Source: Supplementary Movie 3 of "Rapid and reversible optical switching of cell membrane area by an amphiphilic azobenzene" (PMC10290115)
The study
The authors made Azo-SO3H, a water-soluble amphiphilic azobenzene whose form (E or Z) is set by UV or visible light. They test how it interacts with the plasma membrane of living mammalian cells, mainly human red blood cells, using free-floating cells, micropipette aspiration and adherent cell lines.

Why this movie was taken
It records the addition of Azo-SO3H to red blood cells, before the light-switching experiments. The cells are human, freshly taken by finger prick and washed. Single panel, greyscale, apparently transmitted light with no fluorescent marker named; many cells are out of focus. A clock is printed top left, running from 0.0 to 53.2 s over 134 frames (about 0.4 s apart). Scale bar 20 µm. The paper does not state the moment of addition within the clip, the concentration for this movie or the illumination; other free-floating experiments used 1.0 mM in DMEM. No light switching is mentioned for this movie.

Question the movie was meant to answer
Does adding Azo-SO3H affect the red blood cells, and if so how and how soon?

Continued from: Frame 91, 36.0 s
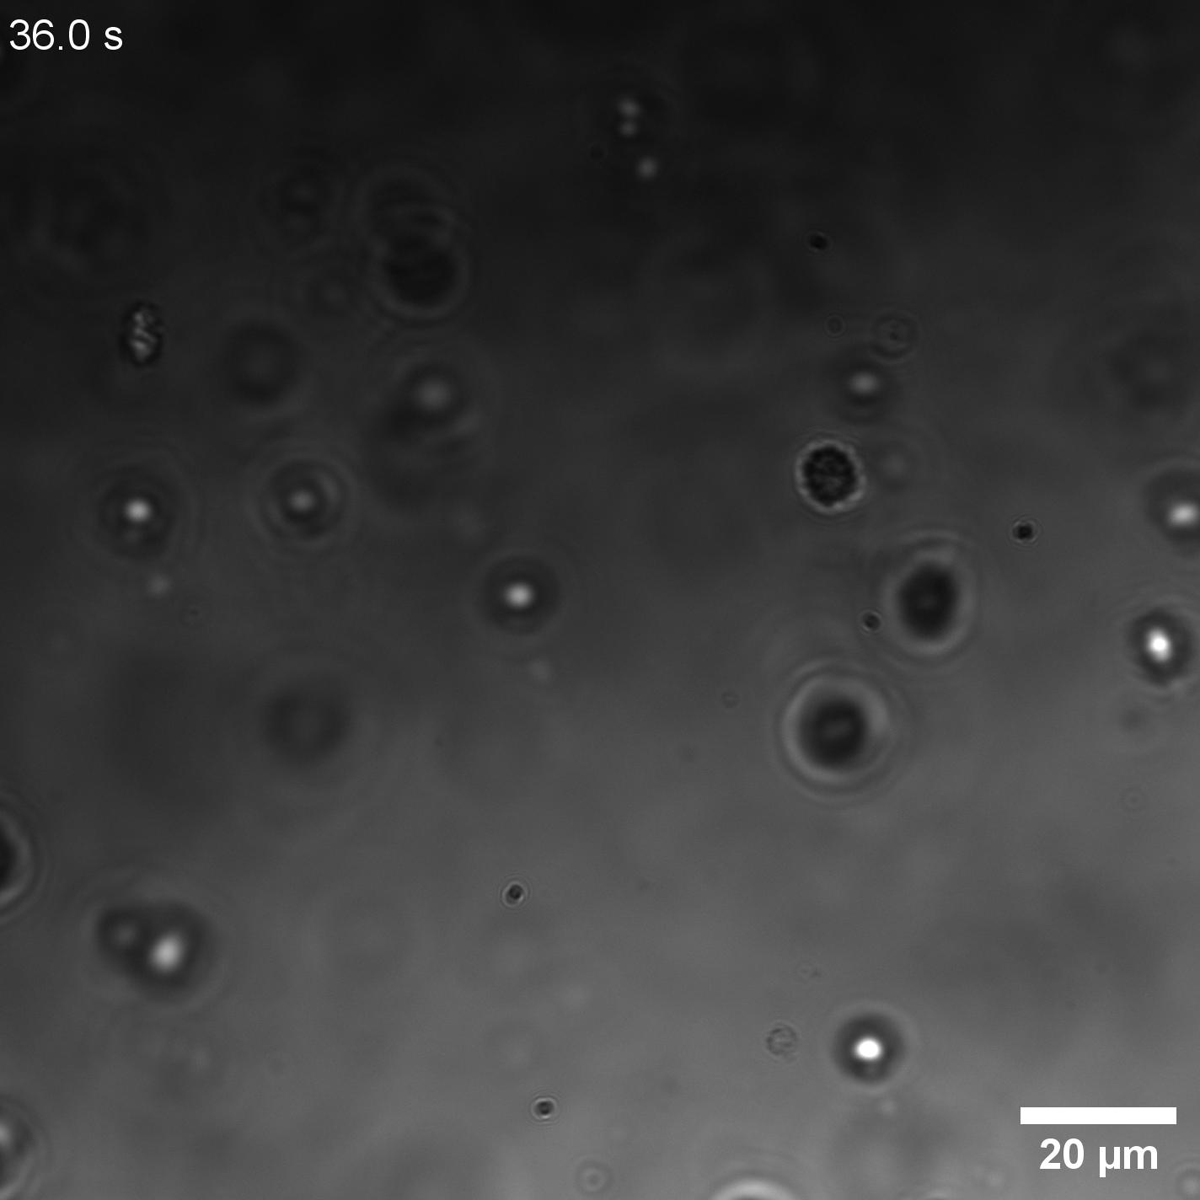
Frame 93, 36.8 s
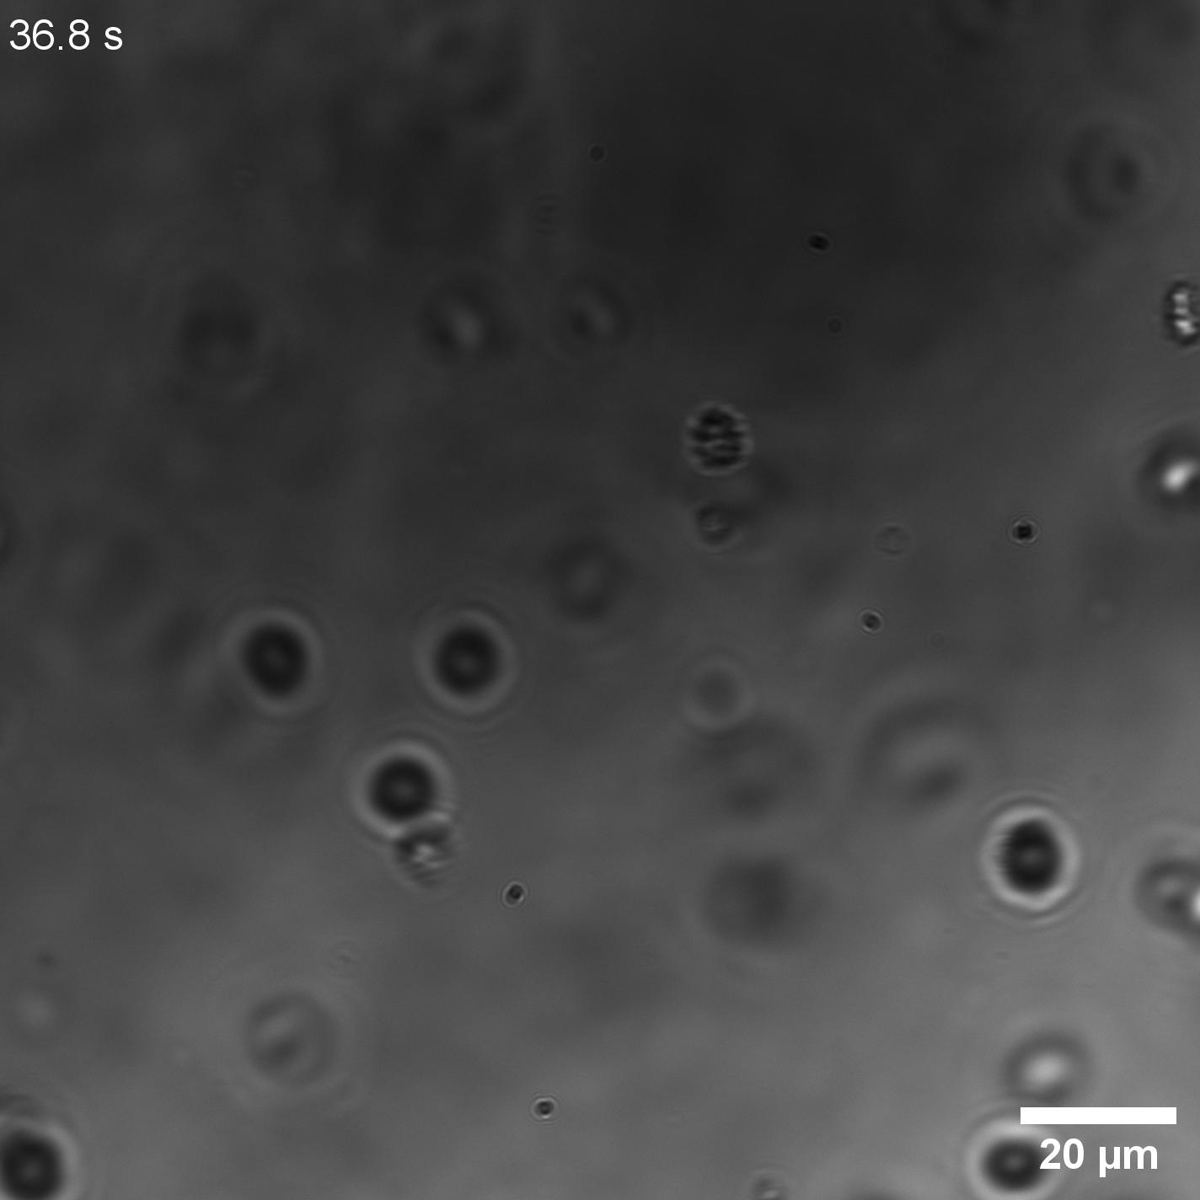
The red cells are being swept along faster, and the crenated ones keep their shape. The group travels about 64 µm in the first 0.4 s and about 71 µm in the next, compared with 30 µm before. A dense shadow crosses and partly lifts, so liquid is probably being handled above them again.

The sharp echinocyte now in view, about 8 µm across, is a different individual that entered behind the tracked group, so spiculation extends to more cells. The narrow lumpy body stays narrow throughout, as a crenated cell carried edge-on might. A dark, slightly defocused cell shows a serrated margin, supporting the view that such dark cells are crenated too.

I gave too much weight to a dish movement: the most defocused cells lag by roughly 4%, and some neighbours separate by a few micrometres, which favours flow, though blur limits this measurement. Widespread crenation still fits Azo-SO3H in the outer leaflet, with osmotic stress not excluded; no lysis is evident.

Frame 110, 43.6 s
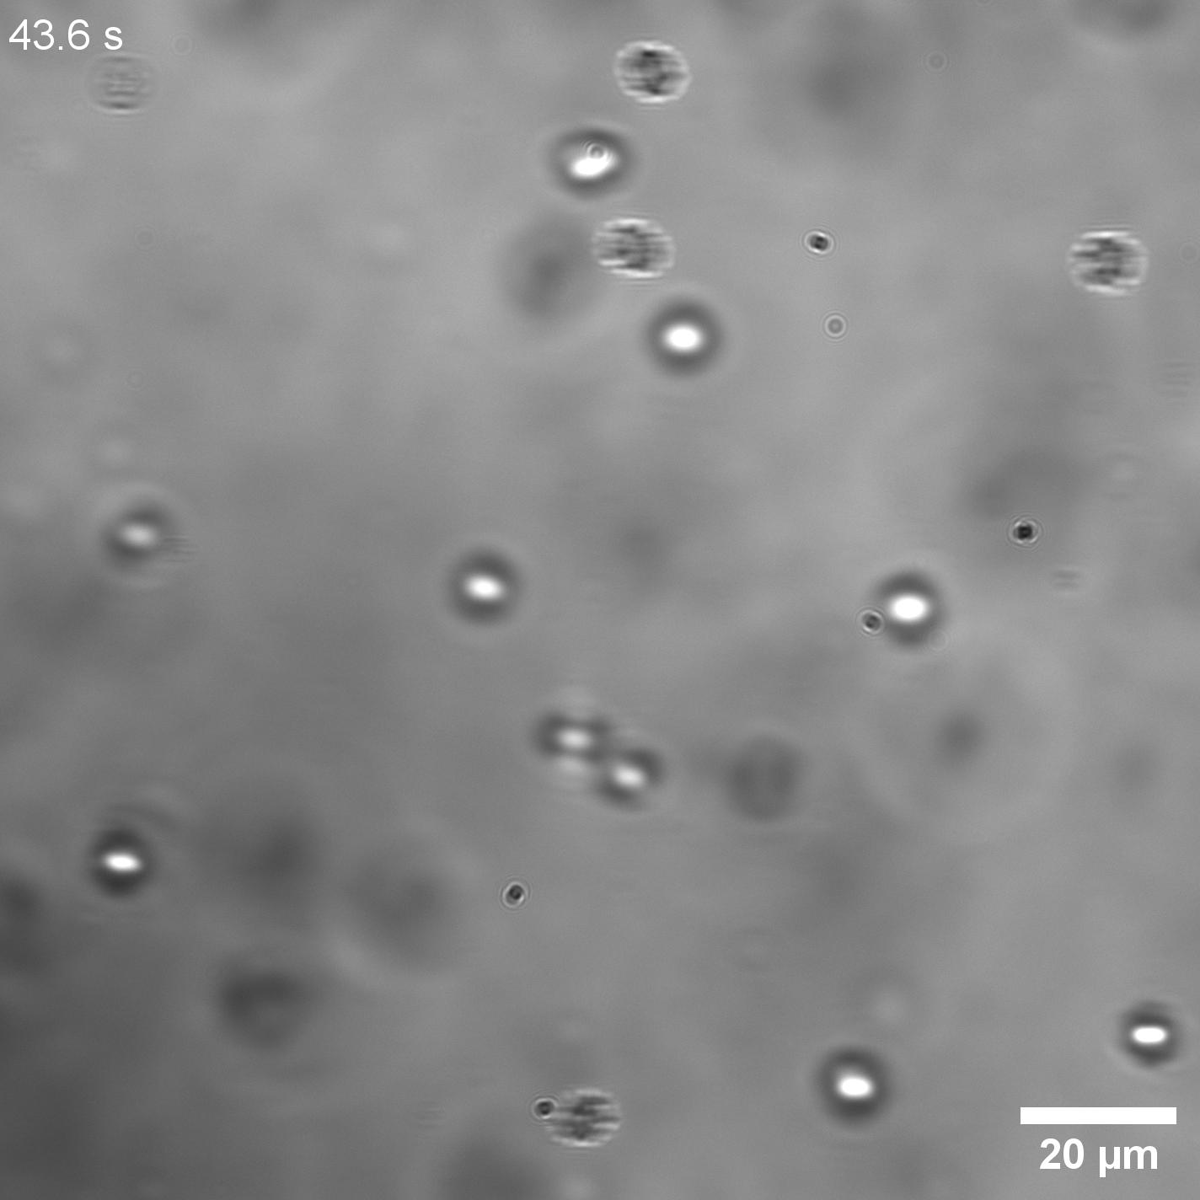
The red cells remain echinocytes about 38 s after the main flow pulse, and a brief calm now tests this in matched individuals. The flow carries the group a further 47 µm by 38.0 s, then nearly stops. During the pause, four dark, blurred cells come into focus by 40.0 s, each evenly spiculated and most only about 6–7 µm across. Meanwhile, the sharp echinocyte of 36.8 s becomes bright-spotted, so dark, spiculated and spotted looks are again one crenated shape at different depths. Sinking or refocusing could move them through focus.

One body is different. Touching a dense echinocyte, it is pale and smooth-rimmed, about 9–10 µm across, with a granular spot and a small bleb when sharpest at 37.2–38.0 s, and it stays pale as its neighbour comes into focus. It could be a red cell that has lost haemoglobin, or a platelet clump or leukocyte, so isolated lysis is possible. The smaller pale bodies could be platelets or fragments.

Flow then resumes and turns repeatedly, smearing the spicules into stripes; the wider cells at 43.6 s are therefore not swelling. Strong focusing of light by the other compact cells suggests that they retain much of their haemoglobin, against general lysis. No dense red cell in focus is a smooth disc, which fits sustained outer-leaflet loading by Azo-SO3H; osmotic stress remains possible.

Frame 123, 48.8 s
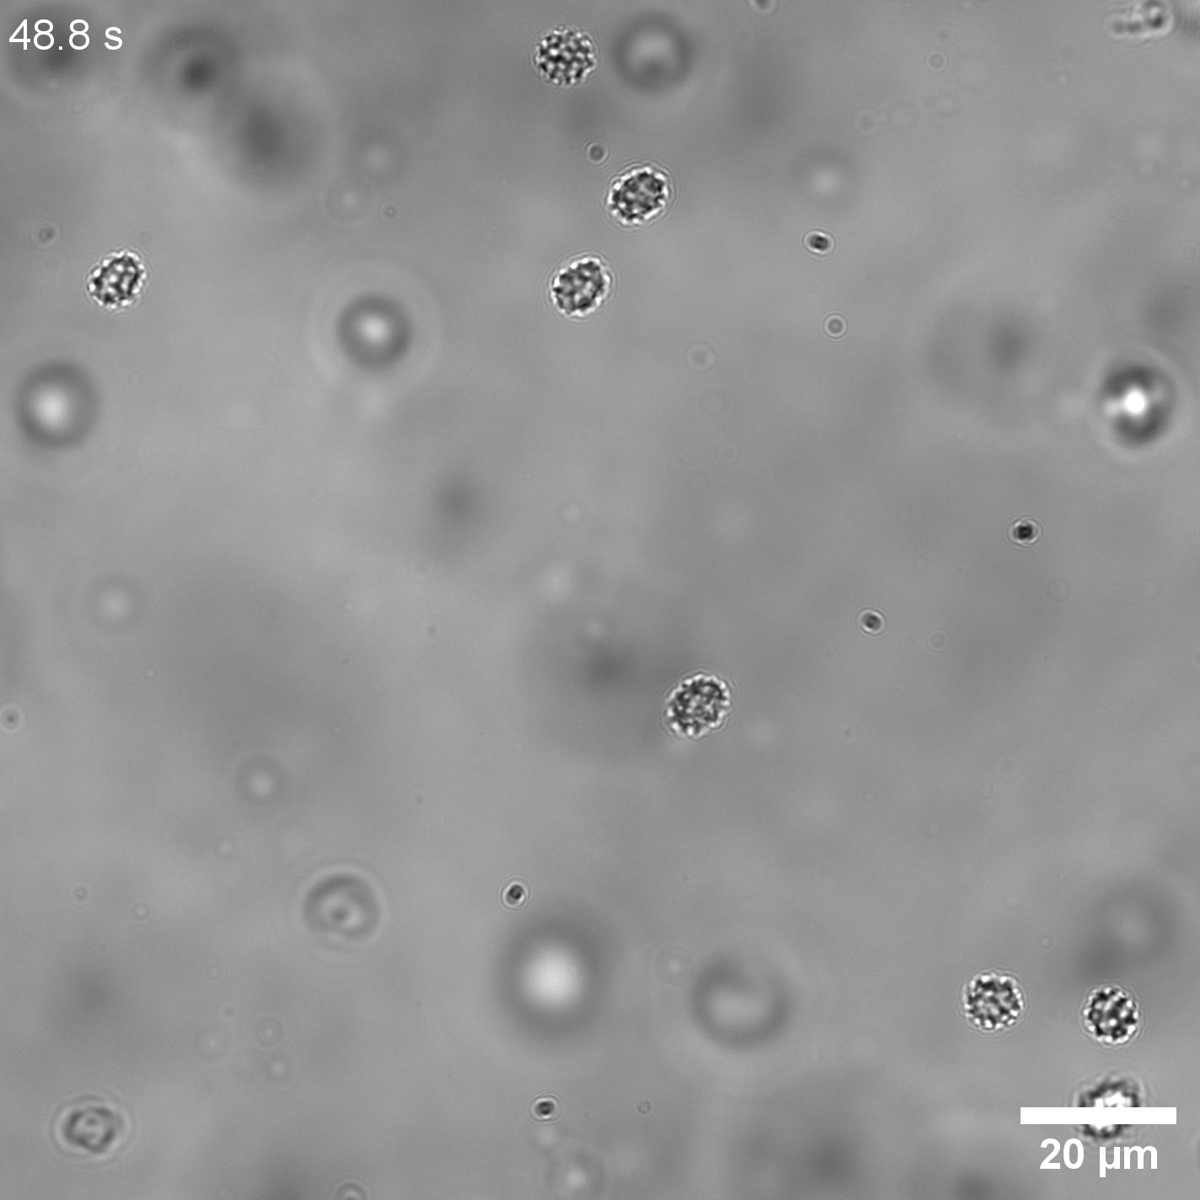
The red cells are coming to rest near the glass as echinocytes, which gives the best comparison yet with the smooth discs at the start. The flow moves the group about 38 µm by 44.4 s, then smears cells in a new direction at 45.2 s, and by 46.4 s it has almost stopped.

From then on, the sharply focused cells move less than about 1 µm in 2.4 s, while blurred cells drift the same way by about 4 to 21 µm. Such graded speed is expected of slow flow over a surface, so the sharp cells are probably settled. All seven that are fully readable are evenly spiculated, about 7–8 µm across, and one followed closely keeps its bumps, so no progression is visible.

Glass contact can itself crenate red cells, but the first settled discs were mostly smooth and cells were spiculated while drifting, which favours the added solution: Azo-SO3H in the outer leaflet, or osmotic stress. Two pale, ringed bodies drift slowly and could be defocused cells or ghosts, but general lysis is absent.

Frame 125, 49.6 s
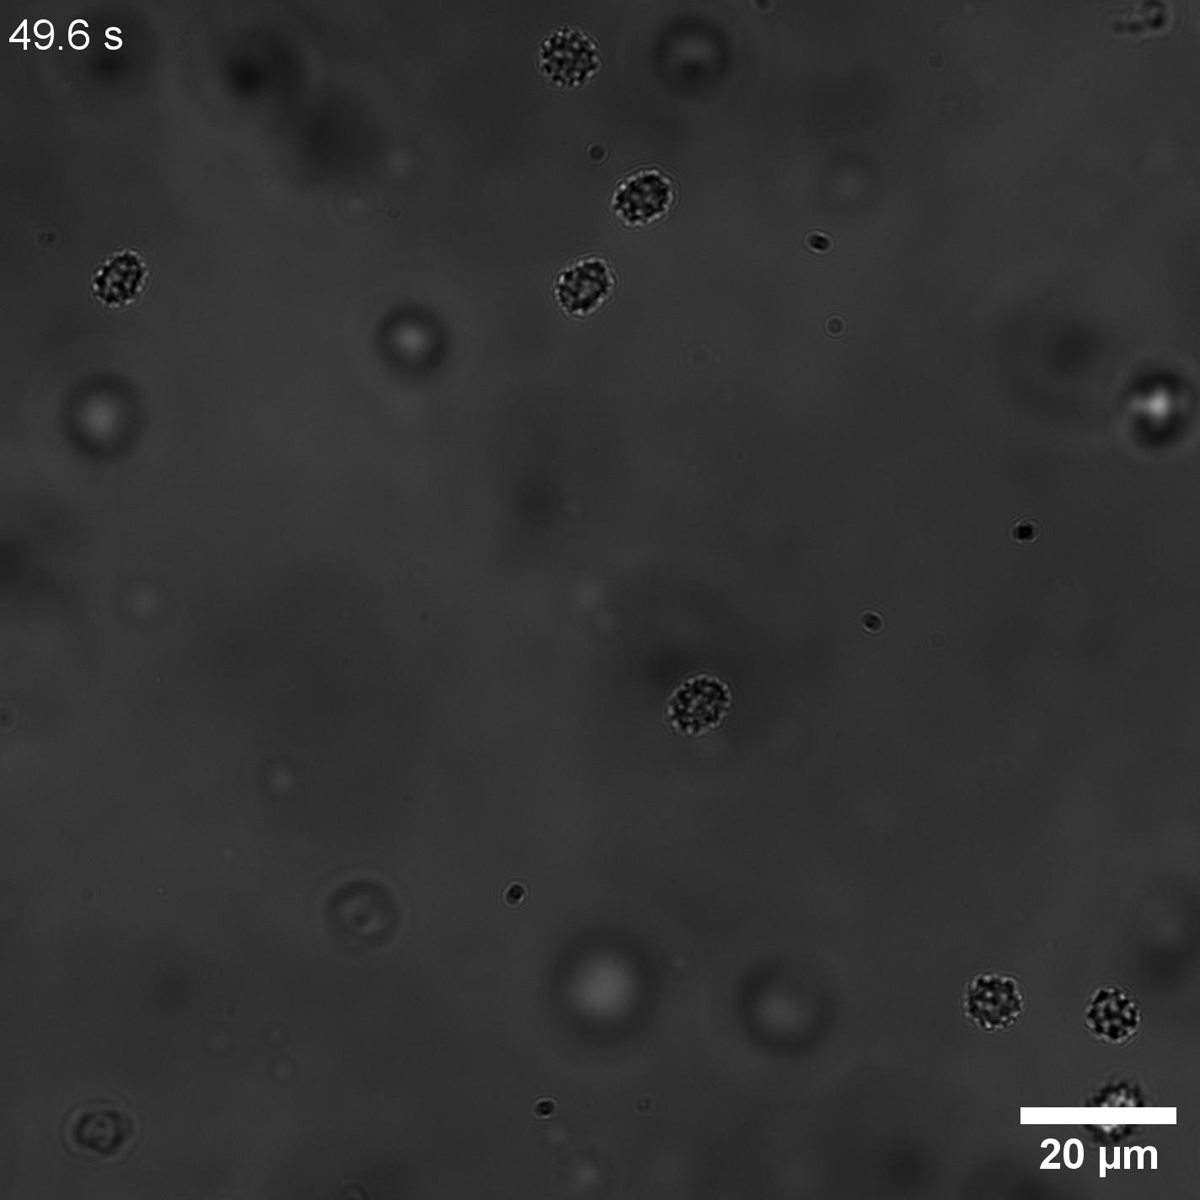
The settled red cells remain echinocytes while a gentle, slightly stronger flow passes over them. All seven sharp cells keep their width and bumpy surface. Several creep about 0.5 µm in 0.8 s while others barely move, so some are only loosely held; cells farther out of focus drift about 5–9 µm in the same direction, as expected in faster fluid farther from the glass. The field darkens strongly by 49.6 s, probably because of liquid handling overhead, so dimmer spicules do not mean haemoglobin loss.

Drift also helps with the two pale, ringed bodies. They move only about 1.5 and 3 µm, roughly matching two dense, bright-centred cells, so they probably lie at similar heights, yet look much paler. This makes defocus alone less convincing and favours haemoglobin-depleted ghosts, although local flow could differ. Isolated lysis is therefore possible; the other cells show stable crenation, still consistent with Azo-SO3H in the outer leaflet or osmotic stress.

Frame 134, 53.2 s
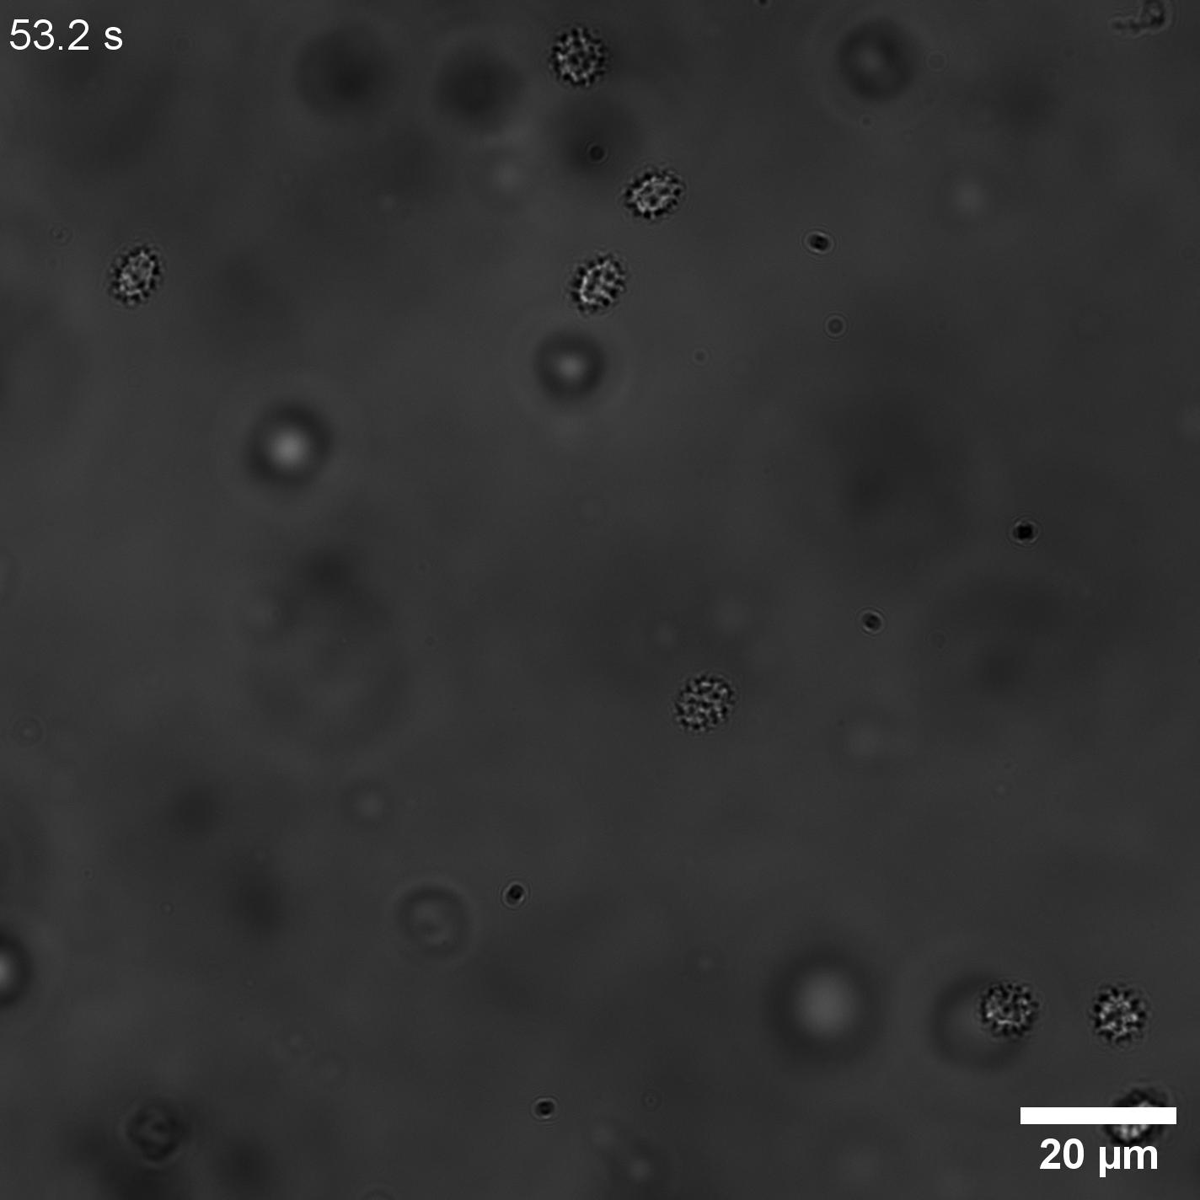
The settled red cells are still echinocytes at the end, about 47 s after the main flow pulse, so crenation looks like a lasting state without progression to lysis. All seven sharp cells keep their width and spicules while creeping about 1–2 µm. Bright-centred cells drift about 20–29 µm the same way, and one blurred cell overlaps a settled echinocyte without visibly dislodging it, confirming that they travel at different heights. One bright-centred cell tightens its spot, probably sinking toward focus.

In the last 0.4 s, every sharp cell switches together from a dark body to a brighter centre with dark rim bumps, so focus changed rather than the membrane.

I leaned too far toward ghosts: the pale, ringed bodies drift about 7–9 µm, unlike most bright-centred cells, and one now looks darker, though a blurred cell may overlap it.

Crenation, readable within about 6 s, fits Azo-SO3H expanding the outer leaflet; without a compound-free addition, osmotic stress remains possible.

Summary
A resting human red cell is a haemoglobin-filled bilayer pinned to a spectrin skeleton. Its disc shape depends on the area balance between its two leaflets and on its volume. At 0.0 s most settled cells are smooth discs, about 8–9 µm across; one is already spiculated, one granular and two have notched rims that stay unchanged to 5.2 s. Flow begins at 2.4 s. A stronger pulse at 5.6 s, probably the main addition, disrupts the settled layer, which is gone by 6.0 s. At 6.4 s five cells streaking near focus still have smooth rims. At 10.4–10.8 s one matched cell leaves fine parallel lines, as spicules would, and by 11.6–12.0 s it and others are spiculated. Through 20–44 s cells drift, surge and pass through focus, and matched individuals stay spiculated. From 46.4 to 53.2 s, seven sharp cells, probably settled, are stable echinocytes about 7–8 µm across. In other work, anionic surfactants crenate red cells by entering the outer leaflet (PMC11987960); Azo-SO3H probably acts this way here.

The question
Partly answered. The red cell population changes from mostly smooth discs (0.0 s, and probably still at 6.4 s) to echinocytes (20.8, 40.0 and 53.2 s). The first probable spicules appear at 10.4–10.8 s and clear ones at 11.6–12.0 s, so crenation takes no more than about 6 s from the main pulse. It then lasts to the end without general lysis. However, no cell is seen converting, the cells before and after cannot be matched, and arrival of the compound is never visible. Osmotic stress, pH, glass contact or handling could also crenate cells (PMC6474605), and the movie has no compound-free addition. Another movie of the study favours the compound: crenated cells repeatedly smooth out and crenate again as the light is switched between UV and visible, which a steady osmotic or glass effect would not explain. Rapid crenation after addition is well supported; Azo-SO3H as its cause is likely but unproven by this clip alone.

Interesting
1. Cells stop at a similar echinocyte stage, with no visible progression for about 40 s. Outer-leaflet loading may have equilibrated, with the skeleton limiting further change. Persistence is well supported; the mechanism is a guess. Test by varying dose, following cells for minutes, and washing with albumin to extract the amphiphile.

2. Crenation seems to appear between 6.4 s, when streaking cells look smooth, and 10.4–11.6 s, when a matched cell is first striped and then clearly spiculated. Mixing and insertion into the outer leaflet would then take only seconds. Confidence is moderate, since the smooth and spiculated cells are different individuals. Test with gentle laminar perfusion of buffer, then compound plus a tracer dye, following the same cells.

3. One pale, smooth-rimmed body beside a dense echinocyte (37.2–40.0 s) stays pale even in focus, and two pale, ringed bodies (48.8–53.2 s) also look less dense than other cells. They could be ghosts from a lysis-prone minority, perhaps older cells, or non-red cells; the later two may simply lie at another depth. Confidence is low. Test with haemoglobin-absorption imaging at 415 nm, released-haemoglobin assays and density-sorted cells.

